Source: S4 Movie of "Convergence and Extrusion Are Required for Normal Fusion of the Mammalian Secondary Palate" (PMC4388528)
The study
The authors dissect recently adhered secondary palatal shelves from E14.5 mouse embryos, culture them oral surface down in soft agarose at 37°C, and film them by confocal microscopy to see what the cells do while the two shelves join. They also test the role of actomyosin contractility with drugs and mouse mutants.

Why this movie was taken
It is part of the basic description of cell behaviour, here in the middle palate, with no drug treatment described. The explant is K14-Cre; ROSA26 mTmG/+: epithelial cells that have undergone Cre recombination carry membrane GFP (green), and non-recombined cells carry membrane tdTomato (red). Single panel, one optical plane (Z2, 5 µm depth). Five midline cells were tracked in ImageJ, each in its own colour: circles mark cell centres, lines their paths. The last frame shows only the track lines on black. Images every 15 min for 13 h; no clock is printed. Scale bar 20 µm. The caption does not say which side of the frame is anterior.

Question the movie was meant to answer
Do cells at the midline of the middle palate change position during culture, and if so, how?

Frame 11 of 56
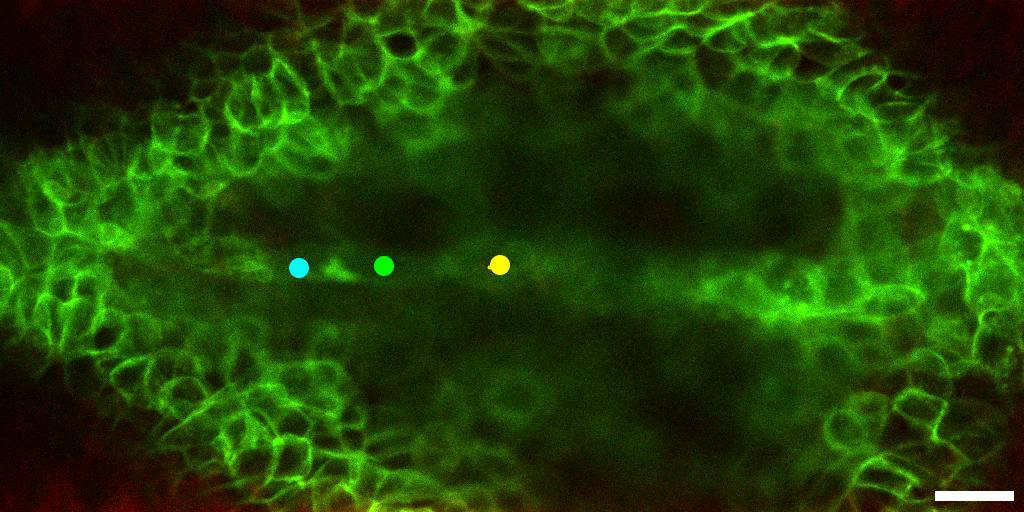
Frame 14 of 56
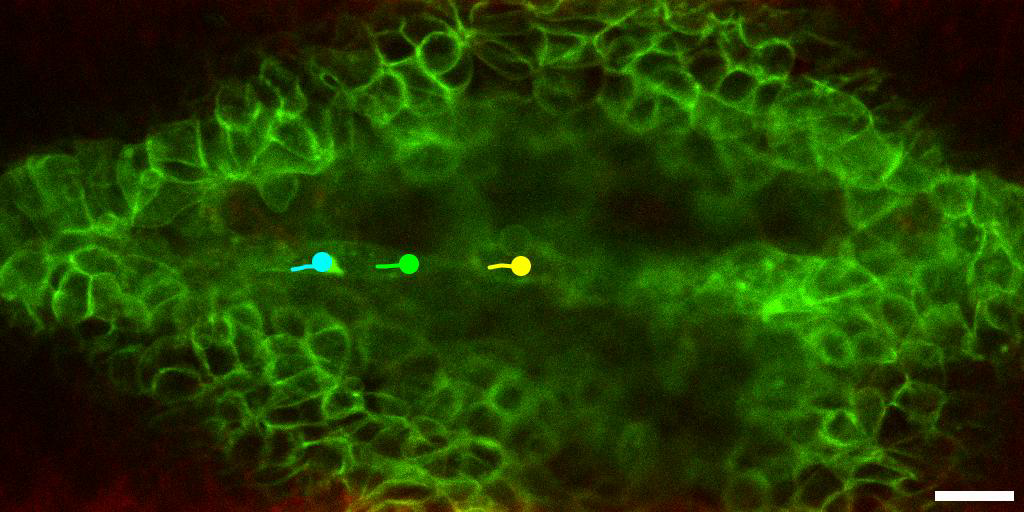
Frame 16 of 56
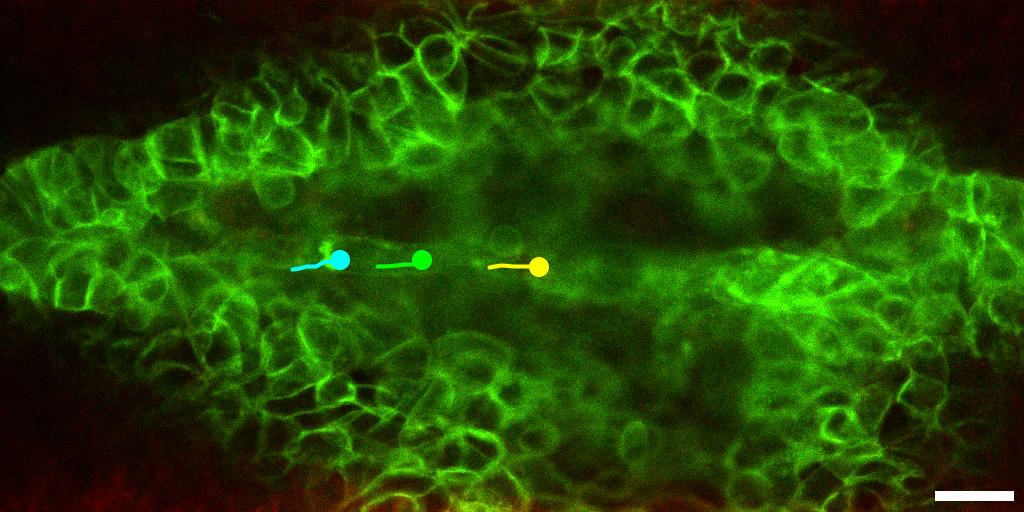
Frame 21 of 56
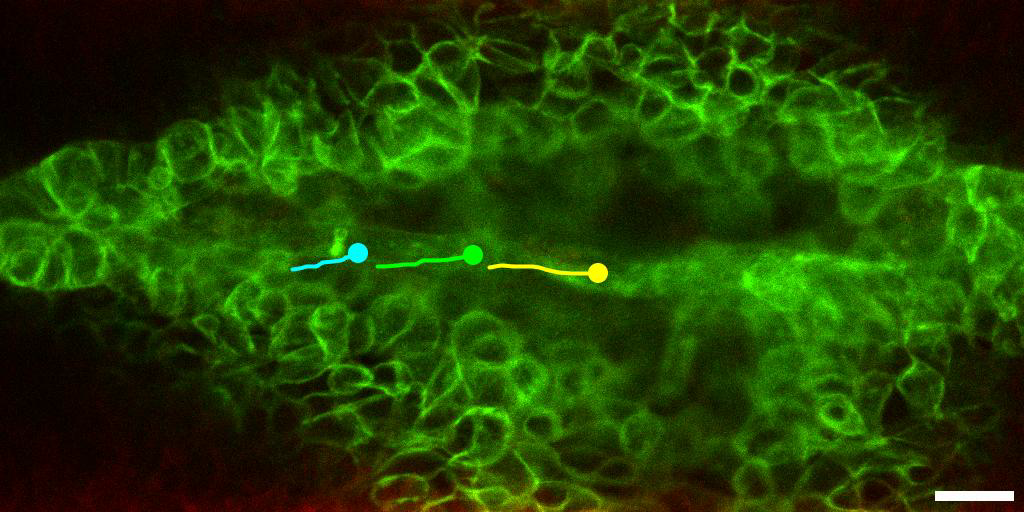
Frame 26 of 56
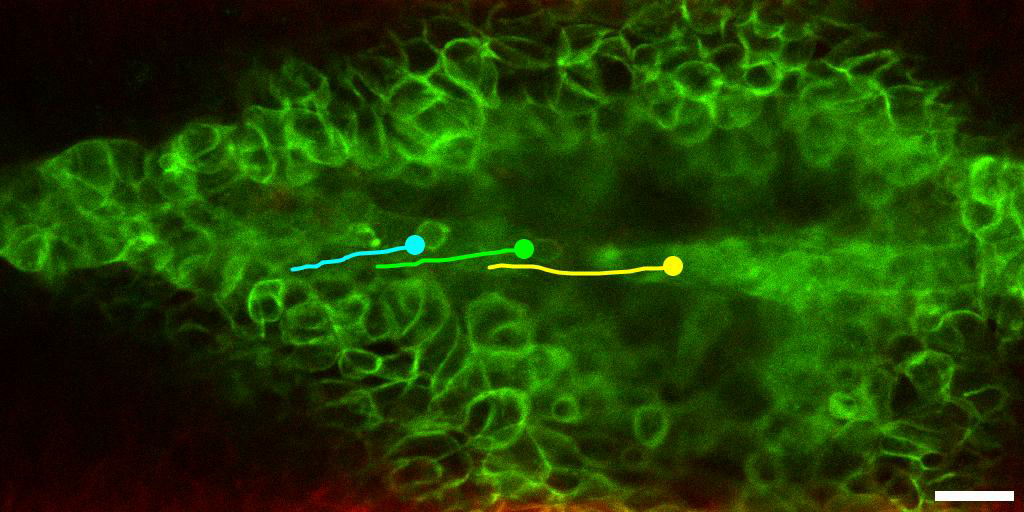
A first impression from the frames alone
Midline flow is one-way, from the end where the flanks zip together toward the wider end. Seen: the epithelial rim changes from a rounded oval to a long narrow V at the rear, where the two flanks meet in a narrow double row. All five tracked cells travel away from that V toward the broader rim, and none goes the other way. Flanks beside the tracked cells close while the cells move lengthwise. Convergence as such fits a contractility study of fusion. What the background does not explain is the strict polarity and its match to the geometry of closure. Inference: progressive closure from one end could squeeze or displace midline cells along the seam, so zipper direction would set flow direction. Rising of a curved sheet through the plane could produce part of the apparent closure.

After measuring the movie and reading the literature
Midline palate cells glide toward the unfused end
In one mouse palate explant, five of five tracked surface cells glide along the joining line away from the narrow end toward the still open end, as the paper itself reports, but their speed does not rise and fall with the narrowing of the groove, so the idea that closure squeezes them along is not supported.

The cause of this flow is untested: no force, protrusion or perturbation data exist for it, and only one middle-palate explant was filmed. What can be seen follows.

The two palatal shelves meet along a groove, and a few superficial epithelial cells travel along its floor. Five of five tracked cells move the same way, in 130 of 130 steps (128 after removing flank motion), covering 30-122 µm at 8.5-17 µm/h. Matching streaks appear in the unannotated pixels, so the tracks are not hand-placement error or drift.

The authors already report this. Their text says that in a few cases middle-palate cells migrate on the oral surface toward the posterior unfused part, citing this movie, and the legend calls such events occasional. The right side is therefore posterior and open (inference from that text). The polarity that looked unexplained is the authors' own description.

The observation needs trimming. Among 169 automatically linked midline features, 28 go right, 10 left and 131 are slow; the rightward bias is strong mid-frame and absent at the far end. A bright far-end body even shifts left briefly. Part of the oval-to-V change is field slide and refocusing in frames 1-9. After that the rear does narrow, mainly through the lower flank, and later re-widens in this plane.

Does closure squeeze the cells along? If so, speed should follow closure. It does not: rear closure fades to zero while the remaining tracked cells move at 16-26 µm/h, a correlation of -0.66, which survives dropping blue (-0.51). But that is a shared time trend, not frame-by-frame opposition. Detrended within cells it is 0.04, and in first differences 0.11. Green even speeds up with closure (rho 0.43) and is slower in its second half; red is unchanged; cyan, blue and yellow are faster. Distances between cells change in both directions. So there is no support for squeezing, and only weak evidence against it. Cells crawling or being pulled past slower neighbours is my preferred reading, at about even odds.

Other movies cannot settle it. None is middle palate, and 0 of 4 opened show a comparable stream. The anterior rose diagram leans anteriorly, toward that region's open side, which keeps a closure-linked bias possible. On single shelves, medial-edge cells migrate both anteriorly and posteriorly away from cleared mesenchyme, so axial movement does not require two shelves pressing together.

Conclusion: a real, already published polarity in one explant; the proposed zipper-squeeze cause is not supported here, nor excluded.

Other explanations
1. Squeeze or zipper pressure drives the flow (first reader), about 25%. FOR: flow points away from the narrow end; green's speed rises with closure (rho 0.43); Fig 1L (anterior palate) shows epithelial displacement only between medial and anterior, that region's open side. AGAINST: no positive coupling over all cells, raw or detrended; continued motion after in-plane closure stalls. A steady, delayed or out-of-plane squeeze is not excluded.
2. Plane change: a tilted surface passing through Z2 makes features seem to travel, about 12%. FOR: focus changes early, dimming and rear re-widening late. AGAINST: compact features persist over many frames. It likely adds to apparent closure.
3. Loose or extruded cells carried along, about 10%. FOR: rounded superficial bodies over slow texture. AGAINST: slow, persistent motion for hours.
4. Whole-tissue drift, under 3%. FOR: frames 1-9 slide; +2 px/frame in frames 21-33. AGAINST: subtraction leaves 8.5-17 µm/h in 5 of 5 cells.

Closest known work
PMC4388528 (source, passages opened): nearest; same movie, same direction toward the posterior unfused part. Left as new: only the closure-versus-speed comparison and the count of slow or opposite midline features, both from one explant.
PMC6562562 (passages opened): on unpaired K14-GFP shelves, MEE at the anterior edge of exposed mesenchyme moves anteriorly and at the posterior edge posteriorly; ROCK inhibitor disturbs the migration. Same: axial migration away from a cleared region. Differs: medial edge face, single shelf, so no squeezing between shelves; mesenchymal pushing is mentioned as a possible contributor.
PMC9188751 (passages opened): streaming MES trails with pulsatile actomyosin. Same: collective streaming. Differs: oral/nasal direction, deep seam, later stage.
PMC7008250 (search abstract only, not opened): neural tube zippering; a moving fusion point, not a cell stream on a groove floor.

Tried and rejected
Drift as the cause of the tracks (rejected by flank subtraction). Inverse timing of speed and closure as per-frame evidence (withdrawn: vanishes after detrending and in first differences). Uniform stretching of the stream (not found; spacing mixed). Midline PIV as a flow measure (near zero despite a working control). Spliced or repeated frames: none seen except the final black frame. First combined PIV script gave no output and was rerun in parts. S1, S5, S6, S10 as replicates: wrong region or unknown orientation. Lag search for delayed squeeze: negative at all lags, but subject to the same time trend.

